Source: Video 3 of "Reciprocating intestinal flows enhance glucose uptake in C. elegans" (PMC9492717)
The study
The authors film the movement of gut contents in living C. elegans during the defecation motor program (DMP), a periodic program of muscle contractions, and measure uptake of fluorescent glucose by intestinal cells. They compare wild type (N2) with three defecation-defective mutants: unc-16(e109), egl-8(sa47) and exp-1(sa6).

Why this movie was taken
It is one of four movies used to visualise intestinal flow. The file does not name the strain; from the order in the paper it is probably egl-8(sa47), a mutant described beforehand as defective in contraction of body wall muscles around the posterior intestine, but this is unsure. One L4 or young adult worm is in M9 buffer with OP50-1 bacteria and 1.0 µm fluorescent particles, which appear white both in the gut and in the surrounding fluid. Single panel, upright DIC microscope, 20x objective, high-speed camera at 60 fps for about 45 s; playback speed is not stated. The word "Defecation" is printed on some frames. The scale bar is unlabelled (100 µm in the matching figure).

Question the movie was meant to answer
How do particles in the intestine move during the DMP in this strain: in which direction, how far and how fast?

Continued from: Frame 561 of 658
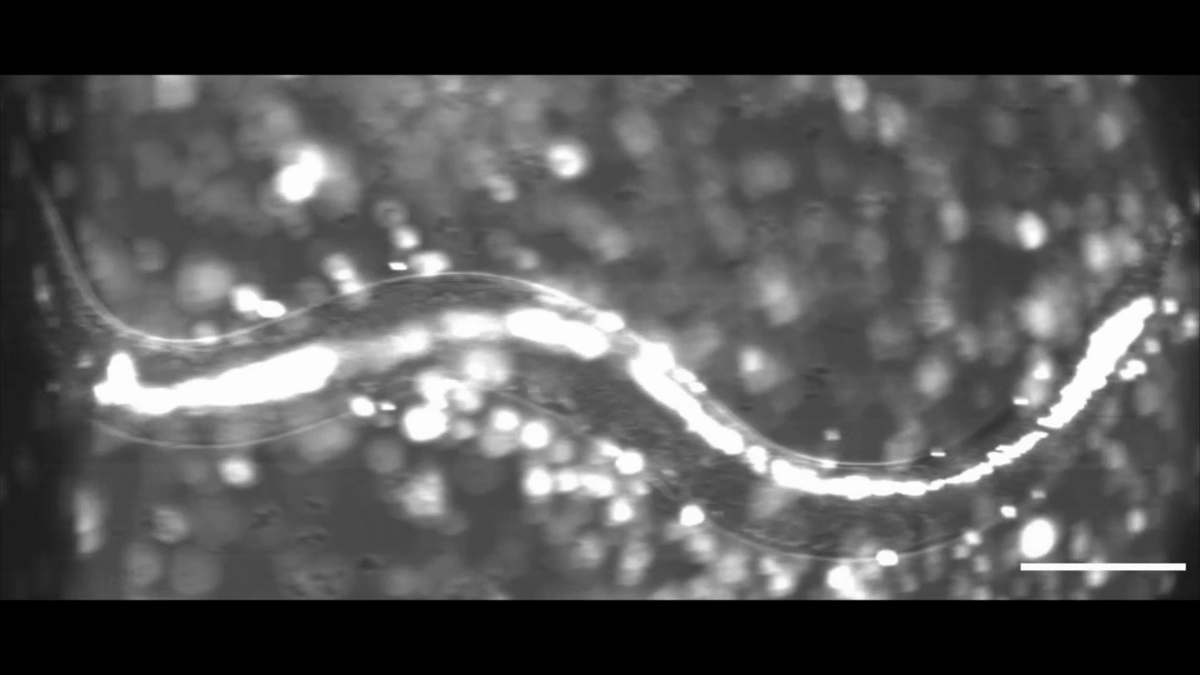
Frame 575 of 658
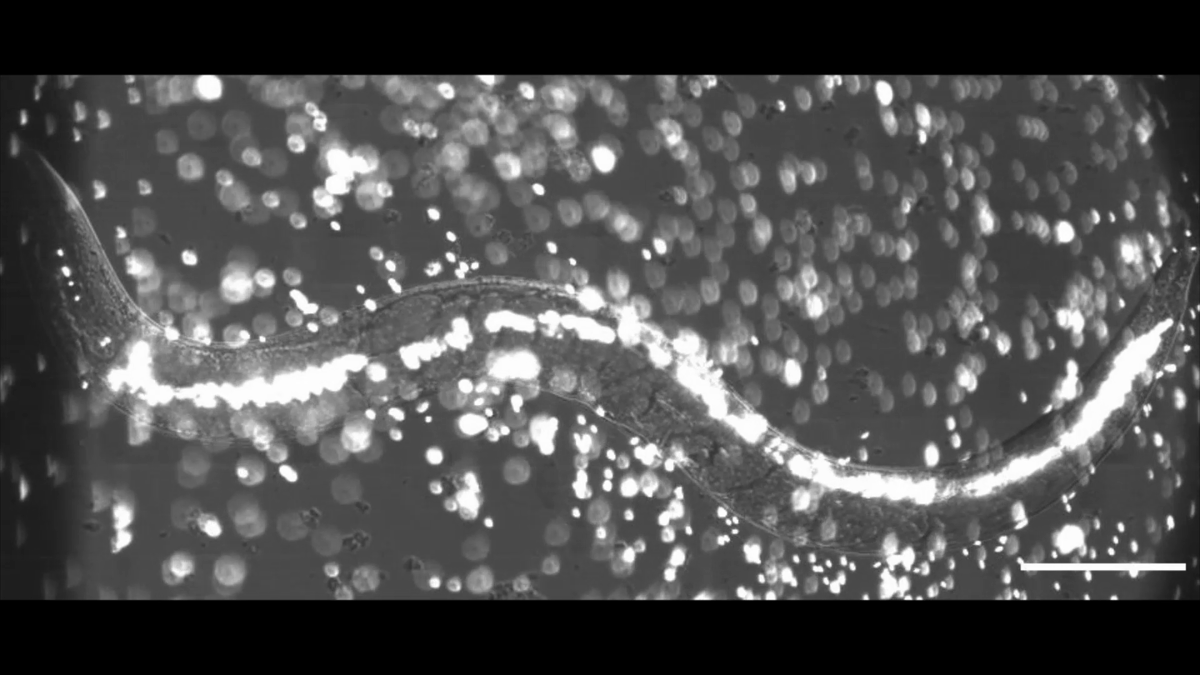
The gut is mostly holding its contents, with a little further tailward lag at mid-body. Relative to outside particles, the worm advances headward by roughly 12–15 µm (if the bar is 100 µm), carrying the front store and the plug's tip with it. The separate mid-body clumps stay nearly level with those particles, so they fall back within the body by perhaps 10 µm. This fits the relaxed posterior gut still accepting contents, or contents simply lagging behind an advancing body.

A focus change explains most of the new granularity. The slim chain ahead of the plug thickens into a soft, continuous band, but defocus could produce this as easily as refilling. The mid-body gap I described also looks bridged, perhaps by particles over the worm, so lasting separation there is doubtful.

The rear pharyngeal bulb is now clearer, with a few particles in it or over it, while the packed store stops just behind, supporting a closed valve. No expulsion is visible.

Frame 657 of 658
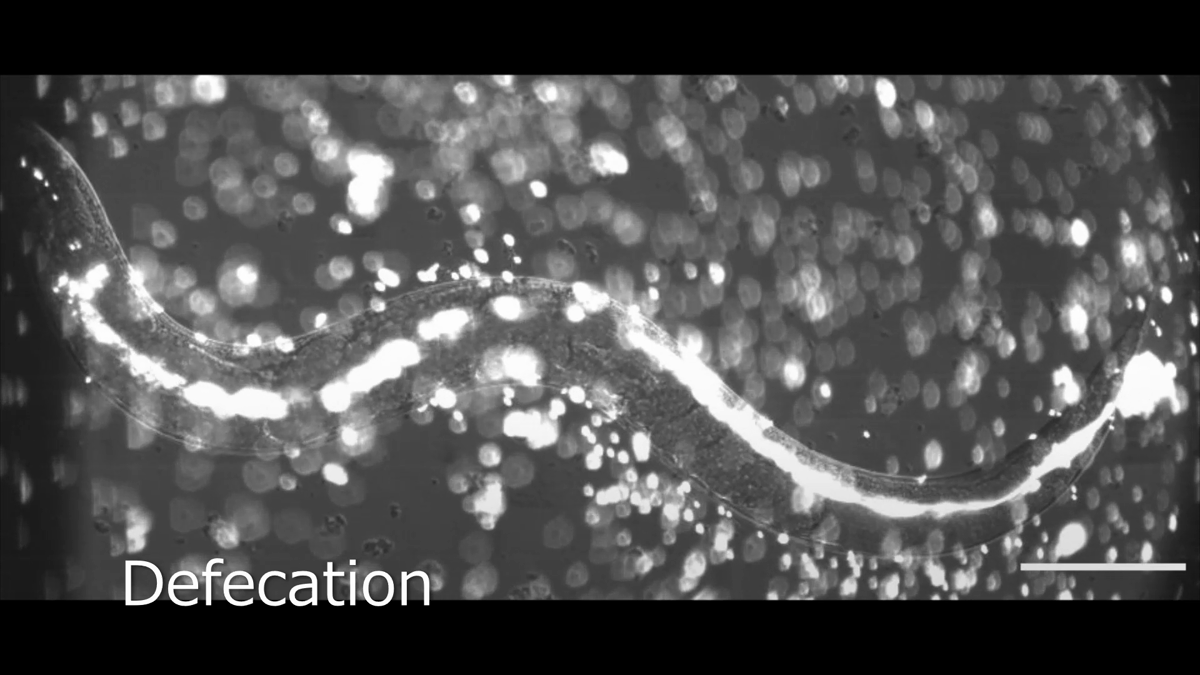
The gut expels waste, the first clear expulsion in this movie. The worm creeps headward by roughly 45–60 µm (if the bar is 100 µm) while the rear plug stays thick. The contents first ride along with the body. From about frame 615 the clumps of the anterior gut turn tailward again, by roughly 25–30 µm within the body, while the rear column still moves with it. Then, in only the last 8 or so frames, the plug abruptly thins to a tapering streak and a dense particle mass bursts out and grows just behind it at the tail. That spot was empty shortly before and the outside particles barely move, so this is fresh waste and not the earlier mass, which was probably left by a previous expulsion.

Enteric muscle contraction, which AVL and DVB trigger in wild type, would open the anus and drive out the posterior contents. The muscles themselves are not resolved. Flow just before the event is tailward, not headward, so no forward surge introduces it here. If this is *egl-8*, the expulsion step can still work.

Much of the gut stays loaded when the movie ends: the column from mid-body toward the rear becomes more continuous, while the anterior store breaks into thick clumps separated by gaps. Late defocus broadens these clumps, so they are weak evidence for a squeeze.

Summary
The gut is an epithelial tube that largely lacks its own muscle, so surrounding muscles move its contents while the pharyngeal valve and the anus close its ends. Times are frame numbers, because the real frame interval is unknown. At first most particles filled the mid and posterior lumen. From about frame 12 they streamed headward, and by frame 143 there was an anterior store, a rear plug and a sparse mid-body. This arrangement held through about 380, with only slight headward spread around 317–359. Between about 383 and 421 the anterior contents packed headward again, then reversed at about 428. They strung back tailward and bridged the mid-body by about 480–490, paused around 517–533, and drifted slowly tailward until about 567 and again from about 615. In the last 8 or so frames the plug thinned and fresh waste burst out at the tail, while much of the gut stayed loaded. Posterior pressure, its release, and then enteric muscle contraction would explain this sequence, but no contraction was resolved. During the first surge the rear body did not measurably shorten, so bending may have supplied some of the pressure.

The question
Partly answered. Contents moved headward (about 12–143, again about 383–421), then tailward (from about 428, with pauses), and finally out (about 650–657). The first headward spread reached up to roughly 300 µm if the bar is 100 µm, and the second moved clumps 25–30 µm. The tailward return ran at about 2 µm per frame at its fastest, bridged the mid-body, then slowed to a drift of a few µm at a time. Speed per second is not answered: playback speed is unknown, and the companion files have very different lengths (298 to 911 frames), so a fixed 45 s span cannot be assumed. The printed "egl-47(sa47)" and the companion movies, which are labelled N2, unc-16(e109) and exp-1(sa6), make *egl-8(sa47)* very likely. The wild-type movie shows the same order of retrograde flow, anterograde flow and expulsion, so the mutation abolishes none of these. In that worm the headward flow clears the rear gut and the expulsion leaves it nearly empty, whereas here a rear plug stays behind. That suggests weaker rear emptying, but this movie ends just after expulsion begins, the loads differ, and there is one worm each.

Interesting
1. *Flow occurred without visible posterior shortening.* In the first surge, mid-body and plug tip slid back together, and two separate headward movements preceded one expulsion. *egl-8* mutants are known to make arrhythmic intestinal calcium waves that often fail to trigger the posterior contraction (PMC4657007), which could give weak or extra squeezes. Confidence is low to moderate. Intestinal calcium and body length could be recorded over many cycles beside wild type.

2. *Flow often opposed crawling.* Contents went headward during the first tailward slide and tailward during the headward advance. Worms are known to tend to back up before expulsion and move forward after it, and *egl-8(sa47)* keeps the raised backward movement (PMC4657007), so both may follow one clock; bending, or contents lagging behind the body, may also drive flow. The association is clear but inconsistent, since a long slide carried little flow and the second headward packing came while mid-body was nearly still. Flow could be compared in restrained or paralysed *unc-54* worms.

3. *The gut held two separate stores.* Contents stopped behind the pharynx, and the mid-body stayed sparse until the return. The valve probably resists reflux, and the mid-body lumen may collapse easily. Confidence is moderate for the valve and low for collapse. Lumen width could be measured with an apical membrane marker.

